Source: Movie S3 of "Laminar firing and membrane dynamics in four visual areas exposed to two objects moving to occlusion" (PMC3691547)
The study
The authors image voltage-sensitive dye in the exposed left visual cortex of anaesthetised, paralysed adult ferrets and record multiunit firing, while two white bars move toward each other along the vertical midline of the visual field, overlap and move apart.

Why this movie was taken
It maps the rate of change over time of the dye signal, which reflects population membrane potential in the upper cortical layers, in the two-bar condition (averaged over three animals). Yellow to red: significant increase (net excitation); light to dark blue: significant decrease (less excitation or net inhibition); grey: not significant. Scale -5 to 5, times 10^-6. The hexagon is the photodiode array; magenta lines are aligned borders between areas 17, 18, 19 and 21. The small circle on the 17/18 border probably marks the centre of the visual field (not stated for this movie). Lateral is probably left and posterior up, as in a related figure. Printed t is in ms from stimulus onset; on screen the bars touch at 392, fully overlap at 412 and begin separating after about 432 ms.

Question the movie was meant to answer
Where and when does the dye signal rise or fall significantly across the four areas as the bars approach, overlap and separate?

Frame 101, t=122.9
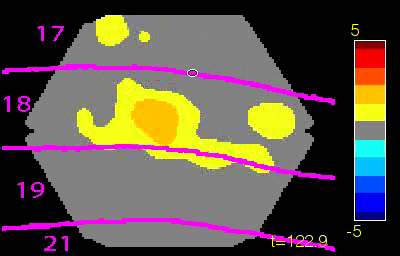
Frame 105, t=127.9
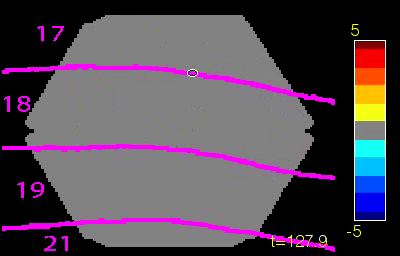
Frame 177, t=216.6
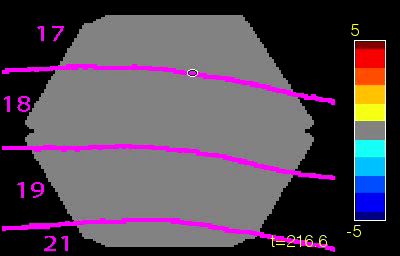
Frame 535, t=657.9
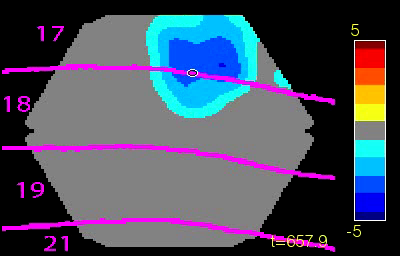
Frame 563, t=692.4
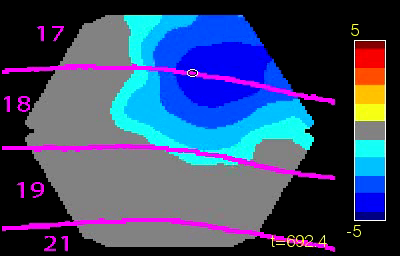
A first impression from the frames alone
The last fall is too large for what should be left to lose, implying hidden slow depolarisation or undershoot. I read the colour bins at the marked point and integrated them roughly over time. The onset rise (about 54 to 122 ms) sums to roughly 200 to 220 scale units times ms, and the final fall up to 692 ms already sums to roughly 150 to 170, about three quarters of it and still under way. The notes put the main overlap fall at its steepest along this same border, and a second fall at 561 to 609 ms follows, with no significant rise there between them. The visible rises and falls therefore do not balance. Inference: either the membrane potential goes well below its pre-stimulus level, or slow depolarisation too gradual to reach significance occurs during the 127 to 342 ms plateau or in the gaps after overlap. A rate just under the first bin lasting over 200 ms could add more than half of the onset rise. The companion recording described in the notes, partly depolarised near 650 ms and near baseline by 700 ms, favours hidden slow depolarisation. That would make the quiet plateau a ramp at the field centre as the bars approach.

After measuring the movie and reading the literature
Unbalanced rate map hides an already plotted ramp
At the cortical point for the centre of gaze, the movie's visible voltage falls add up to about twice its visible rise, most likely because its significance mask hides a later climb and rebounds that the paper already plots.

When two bars approach each other, the cortex representing their meeting point depolarises early, holds, climbs again as the bars arrive, and then loses the gain in stages. Movie S3 shows only statistically significant rates of change, so at this point it shows the first rise and the falls but no second climb. The first reader noticed that this budget does not balance.

First, the limit: the unthresholded rate of these three animals is not published, so the cause in S3 itself cannot be tested directly.

The arithmetic is right. Just below the marked point the onset sums to 233 scale units × ms, the main fall to 302, a second fall to 51 and the truncated last fall to 148. The deficit survives conservative colour bounds (417 lost, 267 gained). Yet it is not about the last fall: the main fall alone exceeds the onset in 70% of sampled pixels, and only 27% share the last fall. The lateral border site is nearly balanced.

The paper's own plots favour hidden depolarisation. Fig 3, centre, 14 animals, shows the signal at about half its maximum after onset, flat to about 200 ms, climbing to its maximum near 400 ms, rebounding from about 515 to 590 ms and well above baseline at 700 ms (read by eye). Fig 6 shows matching rates, and Fig 5 shows the centre above single bars before overlap. In Movie S1, one animal, 60 of 60 points in a central border strip make the second climb, against 101 of 763 elsewhere, and 60 of 60 rebound around 600-650 ms.

Evidence on the other side should be stated. In S1 none of the 60 points is below baseline at 690 ms, but 58 are at 740 ms, with a median of -0.72e-4. A true undershoot is therefore likely after S3 stops, and the last fall may be its beginning. S1 also peaks about 30 ms after S3 has started to fall.

Two details need correcting: the climb starts near 200 ms, and the post-overlap gaps hide a brisk rebound rather than a slow drift. That such a rebound is grey means the mask, or the choice of animals, hides more than slow rates.

The text already describes the late fall at the field centre from 570 ms and suggests delayed inhibition. A later paper integrates excitation and inhibition for single bars and finds they match. What remains new is only the sum, and a caution against reading a thresholded rate map as a voltage record. Possible ringing near 9 Hz (50 of 60 central points in one animal) is a weak lead.

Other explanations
1. True undershoot below the pre-stimulus level by 692 ms as the main cause: about 0.07. Against: N=14 mean still about 0.48e-3 at 700 ms; S1 0 of 60 central points negative at 690 ms. For: 58 of 60 negative at 740 ms, and Fig 2 shows negative signal after single bars. Untested in the three S3 animals.

2. Colour-bin arithmetic error: about 0.02. Bounds leave a deficit of at least 150 at the marker.

3. Display processing (per-animal thresholding, averaging or smoothing) making the shown rate not integrable: about 0.3 as a partial contributor, overlapping the main explanation. For: collapse from 3 to 0 within about 10 ms near 113-123 ms is steeper than in Fig 6, and the Fig 6 rebound is absent here. Against: levels pass through the intermediate bins. Order of processing is not stated.

4. Filter edge effect inflating the last fall: about 0.05. Against: S1 falls over about the same 655-690 ms and continues to 740.

5. Blank-subtraction drift or pulse residue: about 0.05. Stimulus was ECG-locked and respiration stopped; no blank trial is available to test it.

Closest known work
PMC3691547 (source, opened): plots the absolute and rate traces that resolve the imbalance. All that is left is the explicit sum and the caution that S3 cannot be integrated.

PMC5360108 (2017, opened, targeted passages): same group and preparation, single bars. It integrates significant net excitation and net inhibition, finds they match in all four areas with a delay near 125 ms, and reports early and late net excitations at the field centre, then net inhibition after 450 ms. Differs: one bar, p<0.05, and balanced budgets, whereas the thresholded two-bar movie is unbalanced.

PMC2742661 (2009 single-bar paper): tried, not in the open collection; known only through citations.

PMC2936513 (neural field model of dye responses to moving squares): seen in search only, not opened.

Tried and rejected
- That the imbalance belongs to the last fall: rejected; about 70% of pixels have a main fall larger than the onset and only 27% share the last fall.
- That grey simply means below half a unit: doubtful. The grey after onset at the marker could then hide about 200 units × ms (inference) against a deficit of 268 (bounds 150 to 385), so it is not excluded by arithmetic alone; but Fig 6's large rebound is grey here, so the first reader's bound is not secure.
- Masking as an abrupt time cut: rejected; levels pass through the bins.
- Duplicate frames: none.
- Undershoot as negligible: withdrawn; it is clear in S1 at 740 ms (58 of 60), though after S3 ends.
- Conversion to absolute dye units: not done, as the scale does not state per ms or per frame.
- Literature searches gave nothing closer.
- S1's field centre is not marked, so its strip was placed by eye on the border near the activity peak.

